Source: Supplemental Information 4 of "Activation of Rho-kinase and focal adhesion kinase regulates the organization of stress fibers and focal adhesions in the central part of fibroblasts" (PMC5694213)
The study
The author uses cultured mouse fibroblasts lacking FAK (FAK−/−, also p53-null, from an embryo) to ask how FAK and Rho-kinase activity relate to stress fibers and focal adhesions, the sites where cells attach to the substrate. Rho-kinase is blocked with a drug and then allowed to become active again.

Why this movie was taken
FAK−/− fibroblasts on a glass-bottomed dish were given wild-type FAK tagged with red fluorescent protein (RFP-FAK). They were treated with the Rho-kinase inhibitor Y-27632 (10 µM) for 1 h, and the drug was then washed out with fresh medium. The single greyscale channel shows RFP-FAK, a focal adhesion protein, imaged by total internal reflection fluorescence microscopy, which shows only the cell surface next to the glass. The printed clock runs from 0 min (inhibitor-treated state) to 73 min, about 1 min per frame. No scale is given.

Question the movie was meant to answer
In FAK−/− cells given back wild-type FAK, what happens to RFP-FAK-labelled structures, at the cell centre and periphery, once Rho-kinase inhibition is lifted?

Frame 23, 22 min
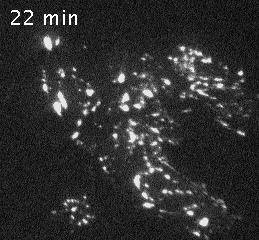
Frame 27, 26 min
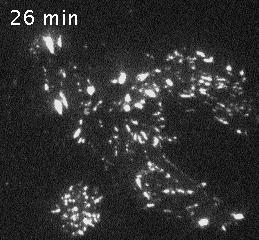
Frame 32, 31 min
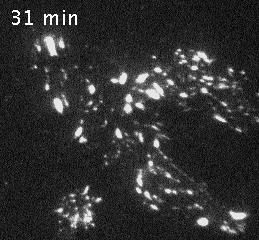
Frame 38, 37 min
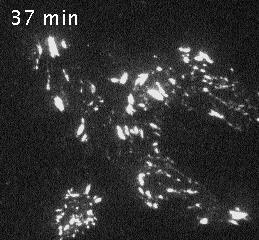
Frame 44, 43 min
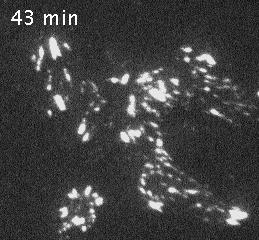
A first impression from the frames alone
Durable 'central' adhesions may have become marginal when the lamella beside them withdrew. Seen: at 16-20 min a field of small sites extends right of and below the oblong patch. After that right margin of dots is lost (mostly by 31 min), the patch borders an adhesion-free region, and it and its right-hand neighbour last to the end while lower-central sites vanish. Inference: the survivors may be privileged because they now anchor a taut concave edge, so persistence would reflect the edge arriving at the adhesion rather than a special central class. This bears directly on how centre and periphery are scored. The outline is invisible, so it is unproven.

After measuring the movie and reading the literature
Cell edge came back toward a 'central' adhesion
In the one cell filmed, part of the cell pushed out beside a large 'central' adhesion and then pulled most of the way back, but adhesions close to that edge neither grew more nor lasted longer than the others.

Three things cannot be tested here: the true outline (no membrane marker), tension (no actin or force readout) and repeatability (no second RFP-FAK movie; 0 of 3 others can test it). All that follows is one event in one cell.

The movie asks what RFP-FAK structures do as Rho-kinase recovers. The first reader suggested that a durable 'central' patch became marginal when the edge withdrew, and lasted because of that.

The withdrawal is there. Weak RFP haze falls to background in the right-hand void but stays raised between adhesions inside the cell. In a band just below the patch the edge moved from x150 to x185 by frame 22 and back to x165 by frame 34, at 3 of 3 thresholds, roughly 6 um of retreat. Focus jumps come later.

Whether the patch itself changed class is less certain. Its horizontal gap to that edge went from 14 px to 38 and back to 4, but its nearest distance in two dimensions shows the return at only 3 of 5 thresholds and rises again to 21-28 px at frames 45-60. It was close to the void at frames 3-9 at 4 of 5 thresholds, so the end state is more a return than a new position. Its right-hand neighbour was not a survivor: it brightened mostly after frame 43.

The causal idea failed the tests available. During the retreat 26 of 47 adhesions brightened, 9 were flat and 12 dimmed; those within 25 px of the right void brightened less (median 1.02 against 1.27-1.47, p 0.012-0.032). The doubling patch is an exception. From frame 38 to the end, near adhesions survived in 6 of 11 to 11 of 16 cases and farther ones in 12 of 14 to 7 of 9, depending on threshold. Brightness retention did not fall with distance (rho 0.08 to 0.22, n=25). A modest effect could be missed (power 0.49 at rho 0.4, n=27). Why the lower-central sites vanish is untested.

The source paper says only that central structures matured, and shows the retreat in Fig. 5 without comment. The nearest opened paper, PMC4167701, already ties adhesion maturation to lamellipodial advance and retraction; PMC3136503 already measures adhesion birth and death against the edge. What is left is a small caution for scoring: 1 of 17 adhesions near this margin went near, far, near again. The paper counts come from static images, so any effect on them is unknown.

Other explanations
1) Edge arrival privileges growth or survival (first reader), about 10%. Three tests, none for it. Growth f22 to f36, 47 adhesions: 26 grew, 9 flat, 12 fell; those within 25 px of the right void grew less (median 1.02, 9 of 22 or 10 of 24 grew) than farther ones (median 1.27-1.47, 17 of 25 or 16 of 23), p=0.012-0.032. Survival f38 to f74: within 20 px 6/11, 10/15, 11/16 by threshold; farther 12/14, 8/10, 7/9. Retention against distance: rho 0.22, 0.10, 0.08, n=25, where the idea predicts negative; distance to any edge at f60 leaned positive, 0.34-0.59, n=27. The retention measure agrees with itself between f60 and f74 (rho 0.60); power is 0.49 at rho 0.4 (n=27), so a weak effect remains possible. Near/far classes are threshold-dependent and far ones include the left and lower-left cells in the growth test.
2) Adhesion size or brightness decides lifetime: area against last frame rho -0.09 and -0.22, brightness against retention -0.19, none significant. About 10%.
3) The void is adhesion-free membrane inside the cell, about 12%. For: the FRNK cell interior is dark in s001 (74 against 64 outside) and in Fig. 2A. Against: the haze contrast, and the RFP-FAK cell in Fig. 2B has a visible hazy body.
4) Drift or focus, about 3%: retreat precedes refocus and survives a same-frame comparison.
5) Lower-central sites vanish because the neck thins also from the left (by eye), about 35%, untested.

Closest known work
Nearest: PMC4167701 (passages opened): filopodial shaft adhesions mature only beside lamellipodia that advance and retract. Same: protrusion and retreat beside a maturing adhesion. Differs: integrin in spreading cells, filopodia, no washout, and here edge proximity showed no benefit.
PMC3136503 (passages opened): paxillin in NIH 3T3 with a membrane marker, 21 cells; mean distance from edge 6.34 um at birth, 9.5 um at death; no obvious effect of position on disassembly rate. Same: distance-to-edge test, no benefit found. Differs: no washout.
PMC2535565 (passage opened): new adhesions form in both lamellipodial advance and retraction. 
PMC5795008 and PMC3726642: abstract openings only.
Left as new: only this single instance during Rho-kinase recovery in a FAK-rescued cell.

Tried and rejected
My own earlier claim that growth was cell-wide was too broad: 26 of 47 grew and 12 fell. My claim that the patch lay beside the void throughout the first ten minutes was also too broad: by f10-14 it was 23-37 px away. Void by connected component leaked left in some frames; replaced by edge walk and band profile. Watershed linking broke at merges; replaced by centroid following, and merged endpoints were then dropped (3 removed). Adhesion sliding not claimed: drift is uncertain.

